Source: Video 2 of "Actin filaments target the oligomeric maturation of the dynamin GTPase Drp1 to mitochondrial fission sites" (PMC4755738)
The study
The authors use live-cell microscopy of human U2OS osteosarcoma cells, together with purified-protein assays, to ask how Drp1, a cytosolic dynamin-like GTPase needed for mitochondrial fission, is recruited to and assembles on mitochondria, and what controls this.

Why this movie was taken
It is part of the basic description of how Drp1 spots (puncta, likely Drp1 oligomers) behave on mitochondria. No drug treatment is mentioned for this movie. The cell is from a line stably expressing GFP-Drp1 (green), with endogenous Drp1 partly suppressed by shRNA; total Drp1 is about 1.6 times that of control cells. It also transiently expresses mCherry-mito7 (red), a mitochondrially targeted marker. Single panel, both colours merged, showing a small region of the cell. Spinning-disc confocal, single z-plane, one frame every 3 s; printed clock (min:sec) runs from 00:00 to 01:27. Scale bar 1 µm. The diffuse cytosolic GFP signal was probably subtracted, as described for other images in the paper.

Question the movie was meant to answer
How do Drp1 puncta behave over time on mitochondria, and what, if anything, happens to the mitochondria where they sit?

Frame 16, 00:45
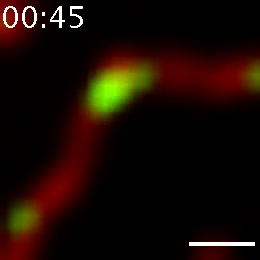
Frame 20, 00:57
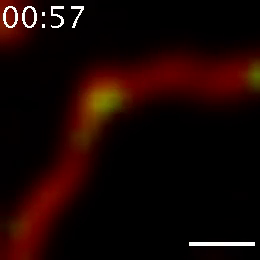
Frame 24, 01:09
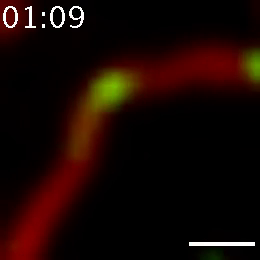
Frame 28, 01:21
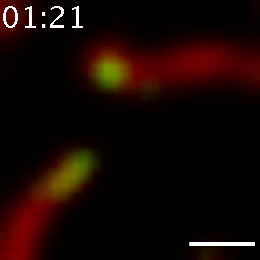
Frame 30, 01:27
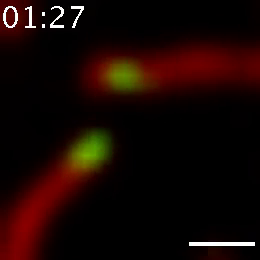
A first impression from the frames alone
The later break falls between two Drp1 clusters that had already separated about 12 s earlier. Seen: at 00:57-01:00 GFP-Drp1 is split into a bend cluster and a descending-limb cluster about 0.8 µm apart, with mCherry-mito7 still continuous between them. Drp1 re-concentrates at the bend at 01:03, leaving a thin trail. At 01:12 the matrix gap opens between the two parts, and each new end carries Drp1 within a few tenths of a µm of where the two clusters lay at 01:00. The matrix marker breaks beside the brightest Drp1, not at its centre. Inference: the split may have marked the cut site in advance, either as two assemblies flanking a bare, strained segment or as one scaffold pulled in two before scission. The notes treat the 01:00 split as part of a rebuild and do not link it to the site of the gap. It is one event, and the tubule moves between frames.

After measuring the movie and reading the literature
Mitochondrion breaks near, perhaps beside, its Drp1 spot
In one filmed division the tubule broke between two places where the fission protein Drp1 had briefly separated 12 seconds earlier, but only one of three such separations in that tubule came shortly before a break, and none of four other divisions showed one, so it is not shown to mark the cut.

A mitochondrion is cut with the help of Drp1, which gathers in spots on its surface. The first reader noticed that the break in this movie falls between two Drp1 clusters that had come apart 12 s earlier, and suggested that the split marked the cut site. That suggestion is not supported: only one of three such separations on this tubule came shortly before a break, and none of four other divisions showed one. Its mechanism cannot be tested here, since there is no outer-membrane marker and one frame every 3 s.

The description itself largely holds, for one division. At 01:00 Drp1 forms two peaks 0.80 µm apart, with a saddle at 2.28 µm along the contour and an unbroken matrix. The resolved split lasts one frame; at 00:57 it is a shoulder. The clusters then rejoin, and for three frames Drp1 is one peak at about 2.0 µm with a tail. At 01:12 the matrix falls to 19, against 103 and 90 on either side, at 2.37 µm, with Drp1 on both ends. Corrected for recoil, the cut lies 0.16-0.47 µm from the last Drp1 maximum. The lower end received 23% of the Drp1, where a cut at the maximum predicts 64%. This favours a cut beside the peak, but the offset is one to three camera pixels, and Drp1 was lost and moved within 3 s, so a cut through the assembly is not excluded.

The link to the split is weak. Pairs at 00:00-00:15 and 00:48-00:51 had no break between them then, and Video 4 shows splitting without division. A random cut under the Drp1 present just before the break would fall between the two earlier peaks about half the time. In the 3D-SIM Videos 7 and 8 the cut is at the spot; Video 6 has a single travelling spot. In favour of a link, the gap lies within 0.1 µm of the saddle, and the first pair had a saddle at a similar position, but alignment error is larger than this agreement. A bare segment cannot be claimed, because the background subtraction described in the paper deepens valleys.

The paper reports reversible merging and unequal Drp1 on the new ends; its figure of this movie skips the late split. Cutting at a Drp1 scaffold's edge is known with purified protein, in 26 of 35 events, and splitting onto both tips is known in cells.

The likeliest reading is ordinary Drp1 remodelling, then a cut within or at the edge of the assembly. What remains new is one sequence in one cell.

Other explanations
Rivals 1 and 2 divide the best explanation by where the cut fell; rivals 3 and 4 replace it.
1. Cut at the edge of one Drp1 assembly (about 45%). For: centre estimate 0.3 µm off peak; partition 23%, not 64%; in vitro edge bias in PMC6286342. Against: the range 0.16-0.47 µm reaches the resolution limit; 3 s between frames; in 2 of 2 3D-SIM divisions the cut is at the spot.
2. Cut through the assembly, which divided unequally and redistributed (about 40%). For: Fig 3-S1B, one spot becoming two across the gap; upper Drp1 fell from 3329 to 1808 and lower rose from 1007 to 1726 in 3 s, fast enough to blur the partition. Against: the partition test.
3. Two assemblies flanking a bare, strained segment marked the cut in advance (about 10%). For: saddle and gap coincide, and the first pair had a similar saddle position. Against: 1 of 3 episodes and 0 of 4 other divisions; the re-merger; Drp1 still at 0.34-0.5 of peak at the site in frame 24; no matrix thinning. 'Bare' cannot be shown: rolling-ball subtraction of radius 2 pixels, described for the paper's Drp1 images and probably used here, deepens valleys.
4. Out-of-plane motion rather than a break (under 5%). Against: a stable gap for 6 frames, recoil of both arms, and the authors calling it fission in Fig 2A.

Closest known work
Nearest: PMC6286342 (opened, passages): Drp1-GFP on membrane tubes; in 26 of 35 fission events the cut was at the edge of the scaffold, in 9 it split the scaffold. Same: a cut beside rather than in the middle of Drp1. Differs: purified system, no earlier split. It also recalls a proposal that Dnm2 severs the tube between two Drp1 scaffolds, which is the flanking model.
PMC13364638 (opened, passages): in cells Drp1 oligomers split at fission into two roughly equal parts, one per daughter tip. Differs: at fission, not before.
PMC4755738 (source, opened): reversible merging, Drp1 on one or both ends.
PMC5576516 (opened, passages): friction-driven scission of protein-coated tubes under pulling, an analogy; its reference list names Morlot 2012 (not opened).
PMC5970238 (opened, passages): Drp1 counting; nothing matching found.
PMC7479153 (listing only): GFP tagging alters Drp1 oligomerization, a caution.
Left as new: only the sequence split, rejoining, cut near the former saddle, in one cell and one division.

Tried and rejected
Material alignment of frames 19-24 by matrix texture: right-arm r mostly 0.8-0.85, with a jump of +0.37 µm between frames 22 and 23, so I used lab-frame mapping and only the 24-25 shift (r=0.98). Matrix pre-thinning at the cut site: none in frame 24. Repeated or spliced frames: consecutive frames all differ. Two lobes in Video 7 as a precursor: they lie across the tubule rather than along it and are not separated by the peak finder, so not counted. Contour kymographs were not made for the other four divisions, so their cut positions are by eye. Searches for cut position relative to Drp1 in cells found no direct test.

